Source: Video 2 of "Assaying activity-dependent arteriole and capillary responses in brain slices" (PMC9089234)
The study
A protocol paper. The authors cut acute slices of rodent cerebral cortex (typically 300 µm), electrically stimulate neurons near a blood vessel, record the field potential, and film the vessel to measure its diameter over time. Slices are perfused with warmed artificial cerebrospinal fluid bubbled with 20% oxygen.

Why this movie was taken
It is the example experiment on a capillary. It is a single-panel, label-free transmitted-light view (brightfield or DIC), with no fluorescent marker; the species (mouse or rat), age and genotype are not stated for this movie. Vessels in slices are cut and lose pressure and tone, so U46619, a thromboxane A2 analogue acting on receptors of vascular mural cells, is added to the bath; a green label marks it. A red circle marks neuronal stimulation (protocol: 200–300 µA pulses, 20 Hz, 3 s). The protocol takes one image every 5 s; playback is 50× real speed. No clock or scale bar is seen in the frames supplied.

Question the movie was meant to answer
Does the capillary's diameter change during the recording, and if so when, in which direction, and where along its length?

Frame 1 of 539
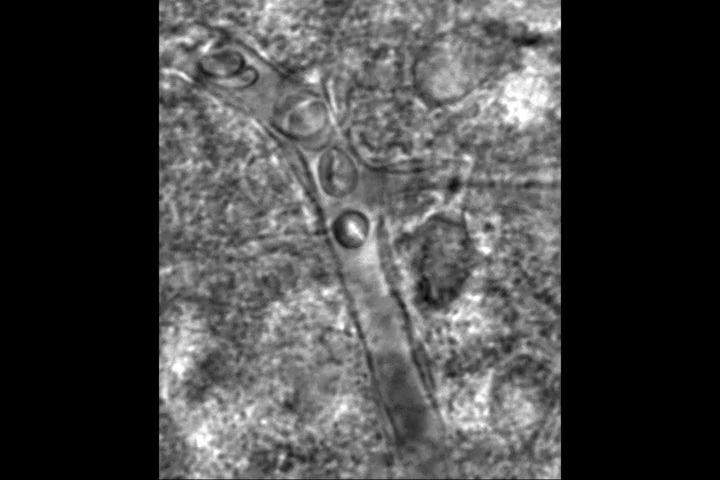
A cortical capillary runs through the neuropil here as an endothelial tube, with a side branch leaving its upper half. In brain capillaries generally, pericytes sit outside the endothelium, sharing its basement membrane, and astrocyte endfeet wrap the outside. Contractile pericytes, often sited near branch points, can raise calcium, engage actomyosin and squeeze the lumen. Active neurons, partly through astrocytes, release messengers such as prostaglandin E2 that relax them, so blood supply follows demand.

The slice has removed blood pressure and much of the tone, leaving little constriction for neurons to relieve. U46619 should restore it by activating thromboxane receptors on mural cells; stimulation then tests whether neuronal activity reopens the vessel.

No drug or stimulation label is present, so this is the baseline. The lumen is open along the trunk, its paired walls separated by slightly more than the width of the red cells probably stranded inside; one of these is rounded like a sphere, as red cells become when they lose their disc shape. The wall looks thicker on one side below the branch, and a dark cell body lies nearby. Either could belong to a pericyte, but without a marker the dark cell could equally be a neuron or glial cell. A single frame cannot show whether any tone remains.

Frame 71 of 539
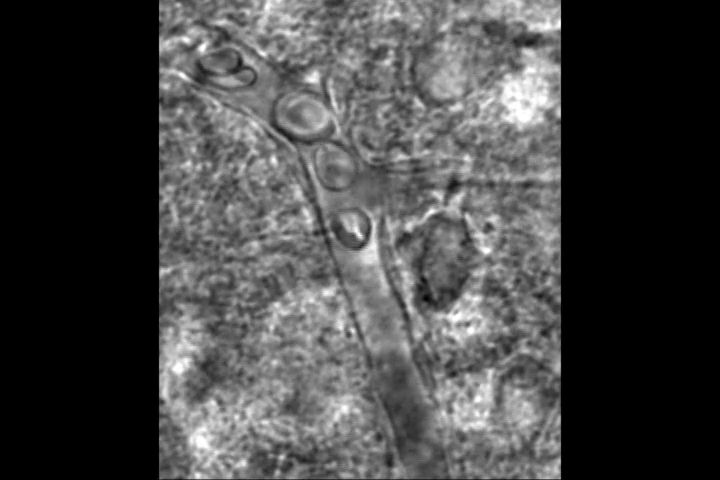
The capillary holds a steady baseline: no drug or stimulation label has appeared, and the trunk walls keep essentially the same separation above and below the branch. The mural cells are therefore not visibly changing their grip, as expected if the slice has lost tone and nothing has yet been added to restore it.

The red cells near the branch keep turning and tilting but stay roughly where they were. Without a pressure gradient there is no through-flow, so thermal jostling or small fluid movements probably turn them, and their freedom to rotate shows that the wall is not pinching them. The cell I called a sphere becomes oval and its bright crease reorients, so it is more likely a disc or cup seen from changing angles.

The lower trunk wall can now be followed further and the upper wall looks crisper, which fits a slight focus or tissue shift rather than dilation.

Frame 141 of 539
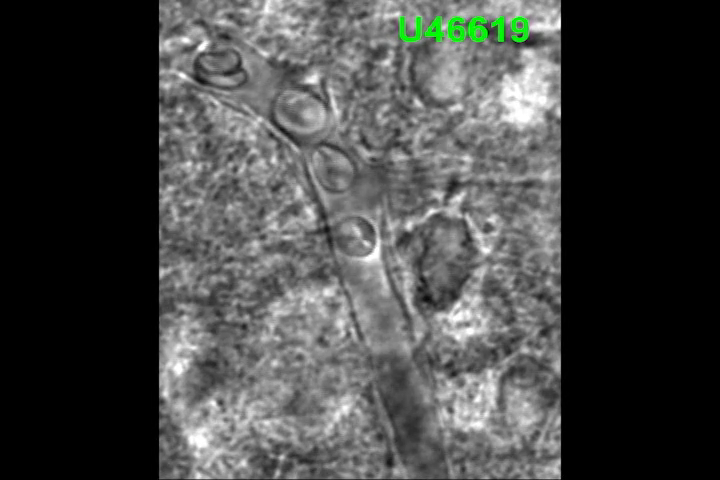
U46619 has now entered the bath, marked from about frame 91, and the capillary begins to narrow at its neck, just above the side branch: the opening there is about 6% smaller than at baseline, and the wall just below the junction has started to move inward. The trunk beside the dark cell body and further below keeps its width. On mural cells, thromboxane receptors generally couple through Gq to calcium release and through G12/13 to Rho-kinase, which together raise myosin phosphorylation and hold it there. So small an early change fits drug still diffusing into the slice and slow force build-up, with pericyte processes near the branch responding first. A slight focus change in this interval could account for part of it.

The red cells keep tilting in place. The one below the branch now presents a broader face and nearly spans the lumen, the opposite of being squeezed; it moves slightly down the trunk but not steadily, so this is not flow. It makes a useful internal gauge: real narrowing at its level should trap or deform it.

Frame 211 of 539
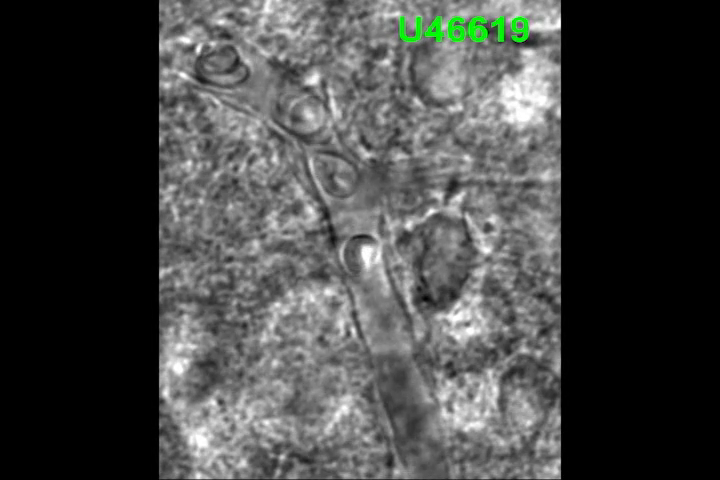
The capillary is now constricting under U46619. The neck above the branch is about a fifth narrower than at baseline, and the trunk beside the dark cell body is about 7% narrower because the wall opposite that body has moved inward. The lower trunk keeps its earlier width. Both walls of the neck approach each other gradually while focus changes little and the surrounding tissue stays put, so this is neither tissue drift nor a focus step. Uneven, slow narrowing over minutes is what contractile pericytes would produce, since they grip the tube at discrete sites, often near branches.

The red cells are less telling than the walls. The one at the branch, rounded for most of the interval, is drawn out and angular by the end and lies close against the wall, as if its space were becoming confined. The lowest cell slips down the trunk, mostly mid-interval, perhaps carried by fluid displaced from above, and its outline narrows while its bright crease broadens. It still turns, so tilting could explain that change and it is not firmly trapped.

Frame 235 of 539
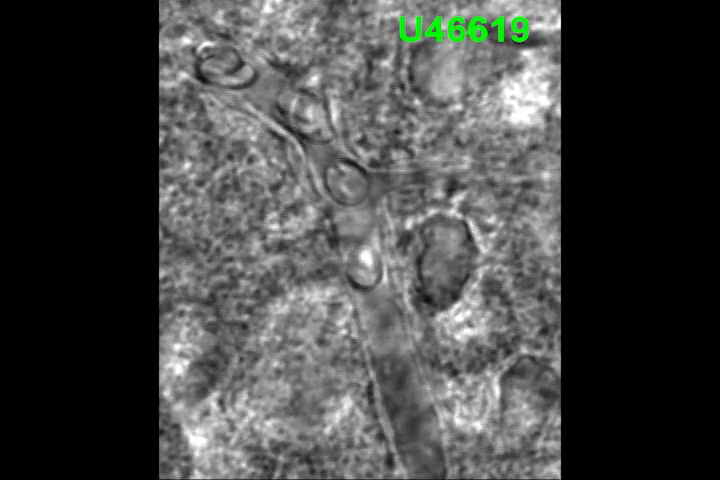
The capillary's constriction under U46619 deepens and spreads down the trunk. The neck and the trunk beside the dark cell body both narrow further, and the lower trunk now also begins to close, by about 6%. The endothelial wall opposite the branch sits further inward and appears doubled late in the interval, while the dark cell body stays put, so this is not whole-slice drift. A graded response, strongest near the junction, fits mural cells gripping locally, probably pericyte processes shortening through Rho-kinase-sustained actomyosin force. The tissue slips out of focus in the last frames, which blurs the wall, but most of the inward movement came before that.

The red cells shift along and across the lumen. The lowest moves slightly down the trunk, turns into an upright oval and now nearly fills the width between the walls; the one at the branch is displaced away from the advancing wall. That cell has rounded up again, so its earlier angular outline was probably tilt rather than confinement. The lumen remains open, and no cell is clearly trapped yet.

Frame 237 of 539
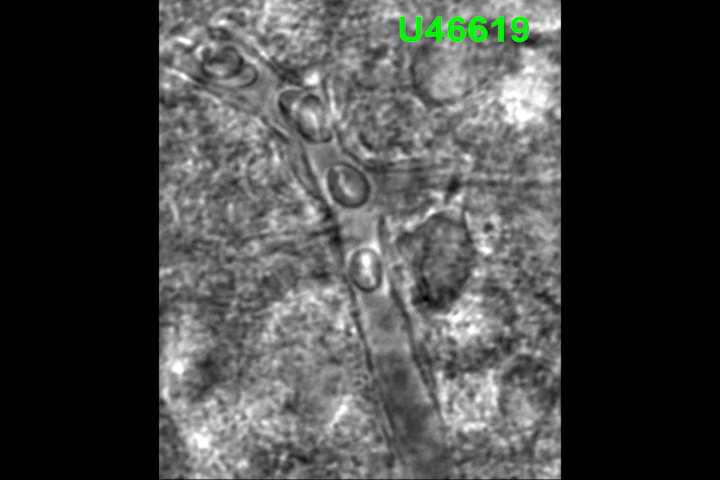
The capillary does not measurably change calibre over these few seconds, but this interval shows that its constriction is real. Cell bodies, neuropil and both vessel walls all sharpen together in a single step, then hold still. Mural cells would shorten progressively and only along the vessel, so the step is a correction of the focus, and it brings the tissue back close to the plane of the opening baseline.

In that matched plane the neck is still almost a quarter narrower than before U46619, and the trunk beside the dark cell body about 16% narrower, with the lowest red cell nearly filling it as an upright oval. The inward wall position therefore reflects mural tone built up under the drug and not the earlier blur. The lower trunk has narrowed less.

Opposite the branch, the doubled wall contour persists and encloses a slim, spindle-like thickening. It could be a pericyte process or soma, or an endothelial nucleus; without a marker these cannot be separated. The red cells barely move, so there is still no flow, and no stimulation has been marked.

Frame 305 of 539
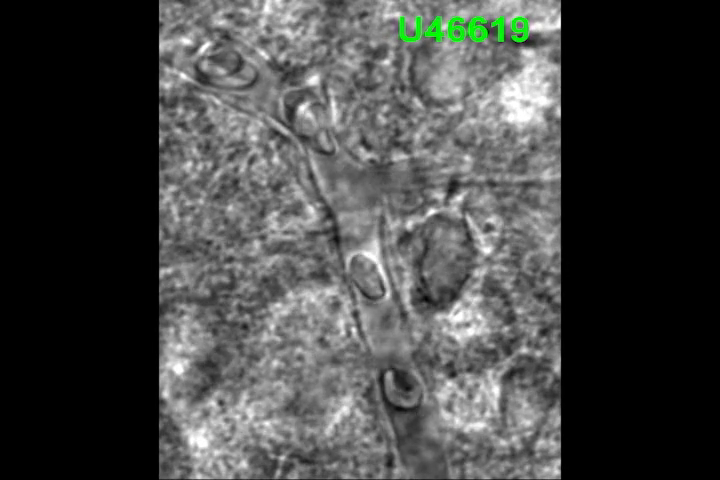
The capillary's constriction has reached a plateau while its contents are pushed down the trunk. The neck settles at about a quarter narrower than before U46619 and the trunk beside the dark cell body at about a sixth narrower, and neither changes much more; the lower trunk closes only slightly further. The two trunk red cells, which had only jostled, move downward together, pause together, then make larger steps; the upper one leaves the branch completely. This directed movement supersedes the earlier "no flow" reading, though it is far too slow and uneven for normal perfusion. Because the local walls are nearly still, the fluid is probably displaced by mural tone elsewhere in the connected vessels, or driven by a small pressure difference across the slice.

Just above the branch, the next cell stays behind and is drawn into a folded, tailed shape against the wall, as a tight neck would do. Tilt or an overlapping cell could mimic this.

Beside the dark cell body, the arriving cell becomes the same upright oval its predecessor was there, suggesting a narrow site, yet both pass through. No stimulation is marked.

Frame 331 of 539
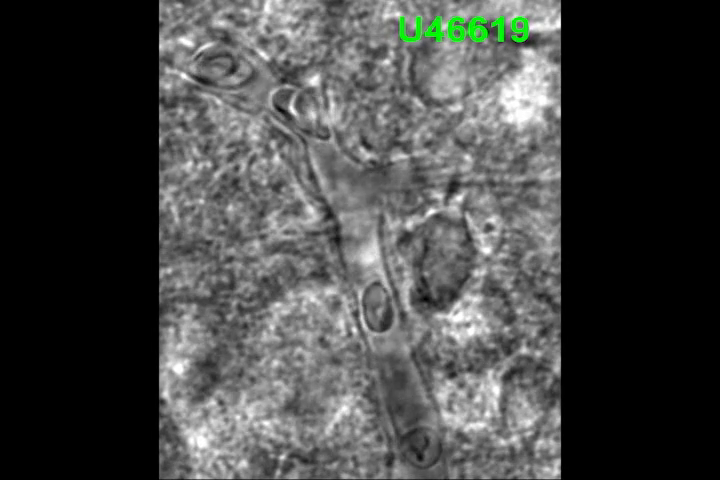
The capillary's contents now part at the branch: the two trunk red cells keep moving down, slowly at first and faster in the second half, while the folded cell just above the branch gradually backs away upstream. Local squeezing there by mural cells would do this, but the neck and the trunk hold almost the same width throughout, so it is not the likely cause. Inflow through the side branch could send cells both ways, and would mean the pressure comes from a neighbouring vessel, perhaps one also constricting under U46619.

Opposite the folded cell the wall still shows two contours. The inner one keeps its inward position while the outer one stays in place, as it would if a pericyte process were bunched between them under steady tension, although an endothelial nucleus would look similar.

The folded cell ends as a crisp crescent beside a rounder lobe, so it may be two overlapping cells, which weakens it as evidence of confinement. The trunk beside the dark cell body keeps its width, and the leading cell rounds up freely further down. No stimulation is marked.

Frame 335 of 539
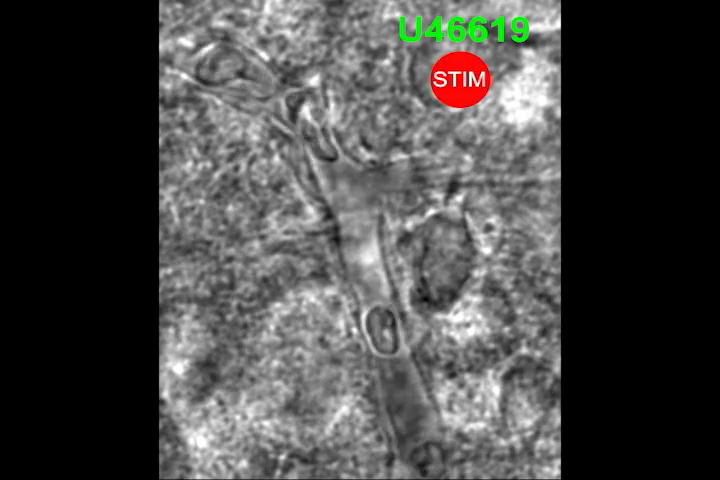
Neuronal stimulation is now marked, and the capillary's red cells respond before its wall does. After holding still, the cells shift down the trunk in one step as the mark appears. The folded cell above the branch reverses its upstream drift and stretches back toward the junction, the trunk cell moves about half its length, and the leading cell moves less, as expected where the tube is wider. The furthest upstream cell becomes teardrop-shaped, pointing downstream. Cells on both sides of the branch now move the same way, so they share one fluid column that is being pushed from upstream and no longer mainly from the side branch.

Wall separation at the branch and beside the dark cell body is unchanged, so the constriction set by U46619 persists and no dilation is visible yet. Relaxation of mural cells by neuronal messengers usually takes several seconds or more. The step probably reflects a brief pressure change, perhaps from direct excitation of contractile cells elsewhere or slight tissue movement. Because the trunk cells were already drifting down, coincidence remains possible.

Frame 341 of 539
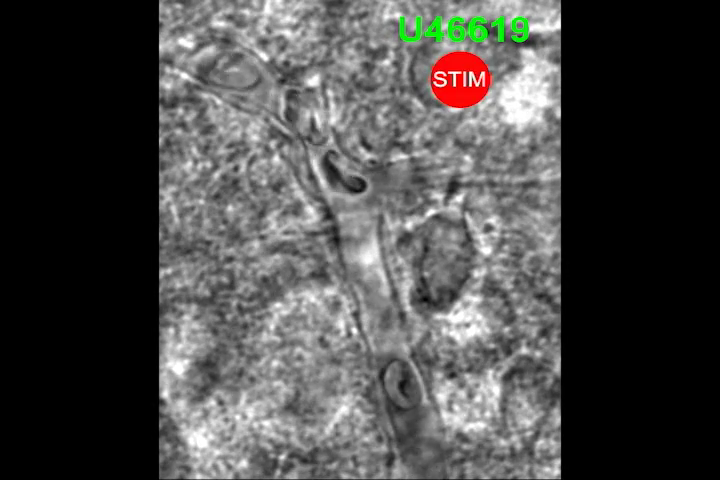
The capillary's red-cell column keeps advancing down the trunk after stimulation, still without visible dilation: the walls hold their separation at the branch and beside the dark cell body. The trunk cell moves well past that body and the leading cell leaves view. A large displacement is followed by a much smaller one, so the push is fading. Something outside this segment probably drives it, such as mural cells relaxing or contracting elsewhere and shifting pressure along the tube. Slight tissue movement or the earlier drift could contribute.

Above the branch, crowded red cells enter the narrow neck, and one emerges into the junction as a dark crescent. Red cells can fold because their spectrin skeleton is flexible, but this could also be a cup seen edge-on. The earlier "folded cell" now looks like at least two overlapping cells, which weakens it as evidence of constriction. The apparent pauses and jumps probably reflect images taken 5 s apart, so the cells' true motion may be smoother.

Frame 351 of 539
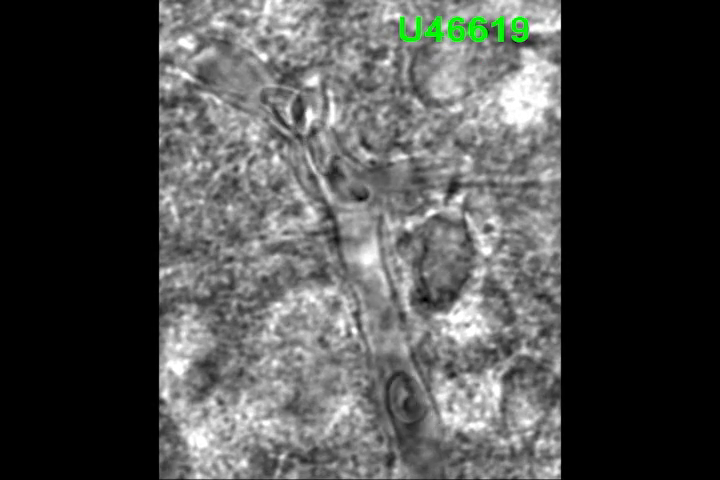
The capillary's red-cell column advances once more, then stalls and begins to recoil as the stimulation mark goes off, still without measurable dilation. The trunk cell steps down, holds, then slips partway back up, while the cells at the junction also push in and then retreat slightly. This shared reversal fits one fluid column whose driving pressure has faded or briefly reversed, perhaps as mural cells or tissue elsewhere relax. Wall separation below the branch and beside the dark cell body stays the same, so no local pericyte relaxation is evident yet.

Above the branch, the red cell from the wider upstream segment moves to the neck and tapers into a funnel as its tip reaches the entrance, then backs off and partly regains its shape. This is better evidence of a narrow lumen than the earlier overlapping cells. The neck remains about a quarter narrower than before U46619, so pericyte tone, more than fixed anatomy, probably holds it tight, although overlap with a neighbouring cell could exaggerate the funnel shape.

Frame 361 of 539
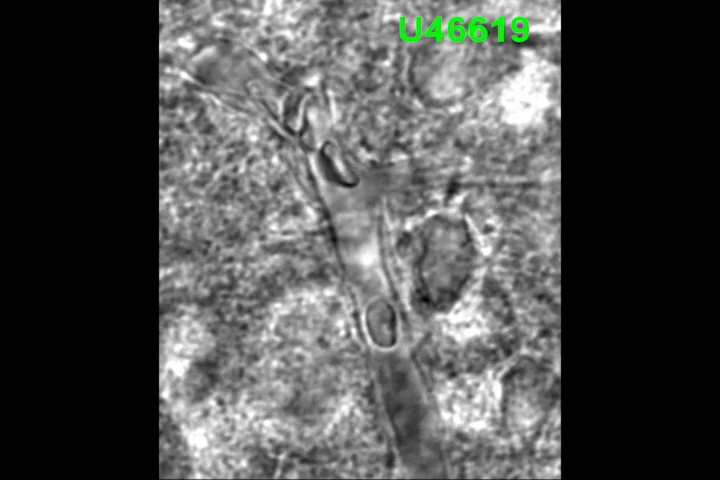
The capillary now begins to dilate, about 30-40 s after stimulation was first marked if images are 5 s apart, as its recoil becomes a clear backflow up the trunk. The walls part by about 3-5% beside the dark cell body and in the lower trunk, mainly because the inner wall below the junction moves outward; the neck has hardly opened. The whole tissue does not change focus in this interval, so the movement belongs to the vessel. This delay suits neuronal messengers, probably partly from astrocytes, relaxing pericytes against U46619; in rat cortical slices, activity-evoked capillary dilation uses prostaglandin E2 acting on EP4 receptors (PMC8606525).

The trunk red cell climbs in steps, with the largest at the end, and reaches the level just below the dark cell body. The crescent cell withdraws toward the neck, and the cells above it edge upstream. The trunk cell travels much further than those at the junction, so fluid displaced from below must go elsewhere. The widening lumen takes up some of it and the side branch could take the rest; cells crowded in the neck may also resist passage. A reversed pressure difference across the slice could add to the backflow.

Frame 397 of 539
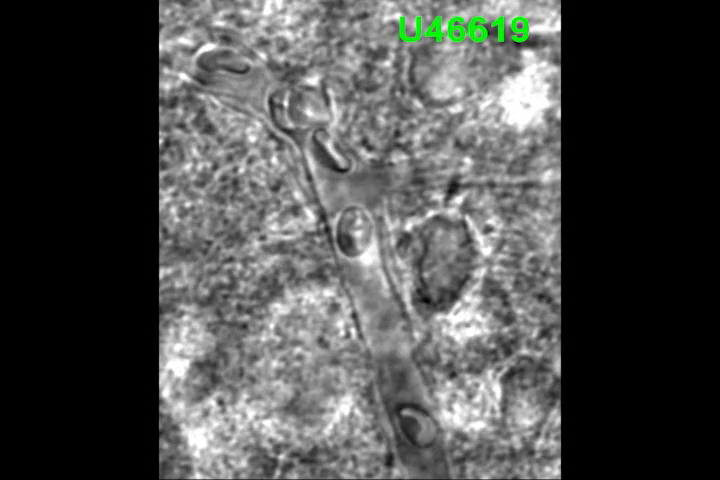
The capillary is now clearly dilating after stimulation, along the whole visible segment. The trunk beside the dark cell body has regained about half of the width it lost under U46619, the stretch just below it nearly all, and the lower trunk more than half; the neck has opened too but remains about 16% narrower than at baseline. The inner wall opposite the branch has moved outward and merges above with the outer contour, while the dark cell body stays in place. Wall movement this gradual, in a tube that had narrowed in the drug, points to reversible mural tone, probably contractile pericytes relaxing as neuronal messengers oppose U46619, although backflow could also distend the wall passively.

The crowded red cells spread into a broader, rounder group in the neck. Widening would draw fluid in, and the trunk column keeps moving upward, slowing toward the end: the trunk cell passes the dark cell body, and a second red cell re-enters from below. The junction crescent retreats only slightly, so the extra fluid probably fills the enlarging lumen or leaves by the side branch.

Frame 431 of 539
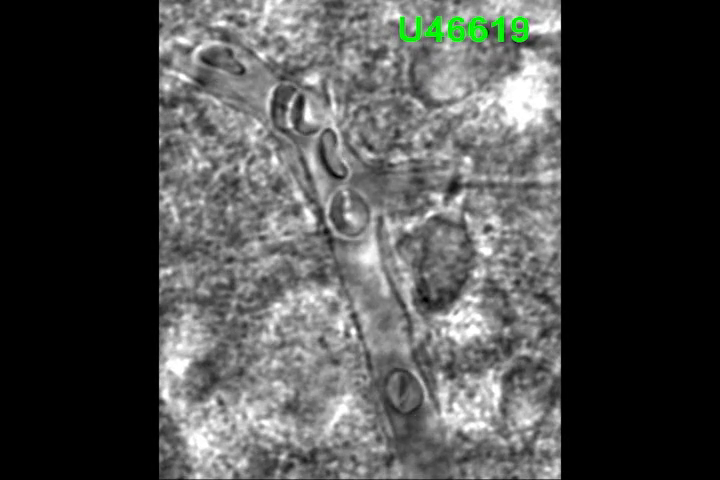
The capillary's backflow is dying away while its dilation continues more slowly. The lower trunk regains its baseline width, the trunk beside the dark cell body holds most of its recovery, and the neck opens further, to within about 8% of its width before U46619. The neck, which constricted most, is therefore the last to reopen, as expected if mural grip was strongest there.

Both trunk red cells creep upstream, but the upper one slows almost to a stop at the junction while the lower one keeps a steadier pace and closes the gap. The upper cell may lag because it lies near the wall, or because the widening lumen is still taking up fluid.

The neck cells hardly move. Late in the interval the whole tissue refocuses, and they resolve into discs stacked almost edge-on, so their breadth partly reflects orientation; the walls are the better gauge, and they keep their wider spacing in the sharper plane. The same refocusing reveals the side branch's walls, making it a plausible outlet for the returning fluid. The upper trunk cell rounds up as it reaches the wider junction, showing no squeeze there. There is no re-constriction, although U46619 is still marked.

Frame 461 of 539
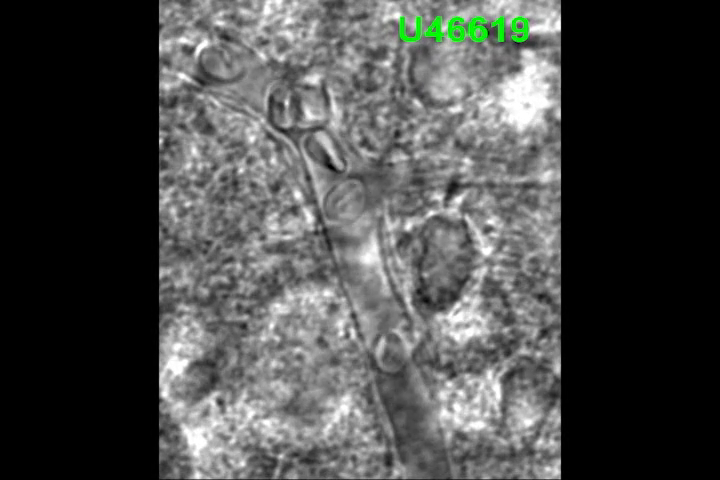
The capillary's dilation has nearly run its course: the lower trunk has returned to its width before U46619, and the neck and the trunk beside the dark cell body creep outward only a little further. There is no re-constriction, although U46619 is still marked, so either the relaxing influence outlasts the stimulus or the drug's grip is fading.

The red-cell column still seeps upstream. The lower trunk cell keeps creeping toward the junction while the upper one advances only slightly, so their gap keeps closing. Because the upper cell now sits at the mouth of the side branch, fluid passing it can probably leave there, and little widening of the lumen is needed to explain the difference.

Above the junction, the crescent-shaped cell turns gradually and broadens into a creased disc, and the teardrop-shaped cell further upstream becomes round. These crescent and tailed shapes were therefore at least partly edge-on views, weak evidence of squeezing on their own. The neck cells remain stacked side by side, almost stationary, even though the walls around them have moved apart.

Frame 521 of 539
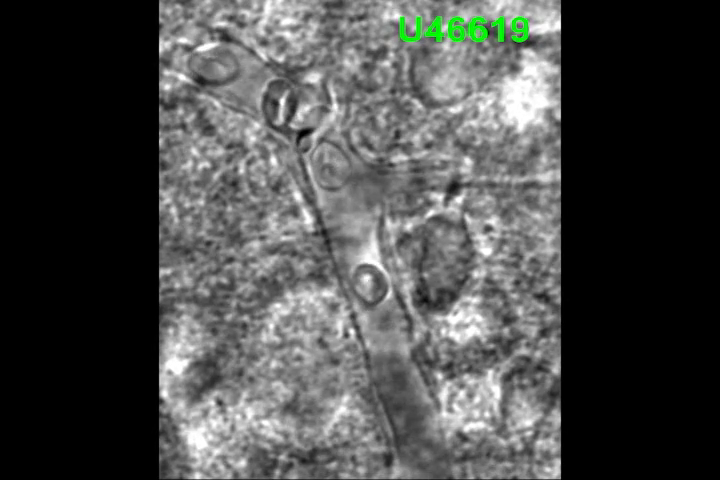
The capillary completes its recovery as its red-cell column keeps draining upstream. The neck and the trunk have both regained essentially the width they had before U46619, and the wall just below the junction lies slightly beyond its starting position. With the drug still marked, no detectable constriction remains in this segment. That outlasts the brief stimulus by minutes, so a fading response to U46619, for example through receptor desensitisation, may have joined the neuronal effect.

The upper trunk cell passes the mouth of the side branch and continues toward the neck, so some of the backflow crosses the junction. The lower cell travels about twice as far and slows near the end; the missing volume probably leaves by the side branch, though that outlet remains unproven.

In the neck the stacked cells barely move while the arriving cells close up behind them, so crowding now holds them more than mural tone does. The junction cell withdraws into the entrance until only a small dark hook shows against the wall. It may be folding into a tight space, but an edge-on view partly hidden by its neighbours would look similar. Beside the dark cell body, the lower cell turns freely and becomes round, as a reopened lumen allows.

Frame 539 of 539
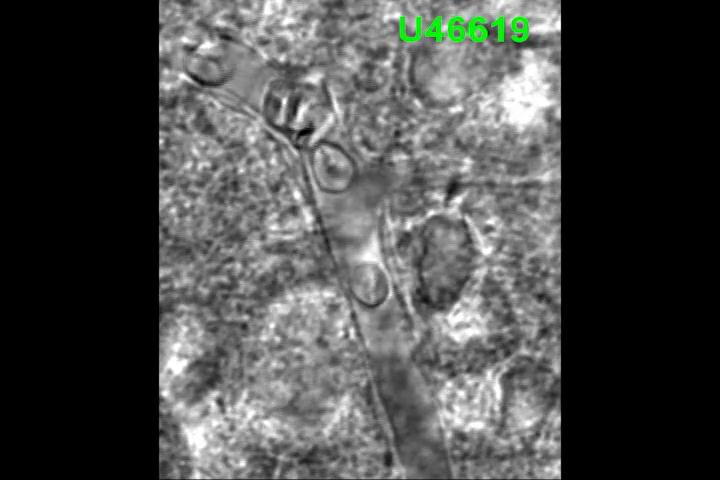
The capillary's red-cell column has come to rest: the backflow that followed stimulation has died out, so whatever pressure difference drove it has probably equalised. The two trunk cells stay beside the neck entrance and the dark cell body, and the stacked neck cells stay in place. The walls hold their recovered separation, with no re-constriction, although U46619 is still marked.

The remaining change is one abrupt, tissue-wide refocus. It turns the small hook in the neck into a flat dark bar beneath the stacked cells, so that shape depends on depth and does not show a cell folding under squeeze. The neck is crowded rather than constricted.

Overall, the capillary narrows in U46619, by about a quarter at the neck, a sixth beside the dark cell body and a tenth in the lower trunk, holds that calibre until stimulation, then dilates from about half a minute afterwards back to its starting width. Slow, uneven narrowing and reopening fit contractile pericytes, though no marker identifies them. With one stimulation and no control, neuronal activity is the likely trigger but is not proven.

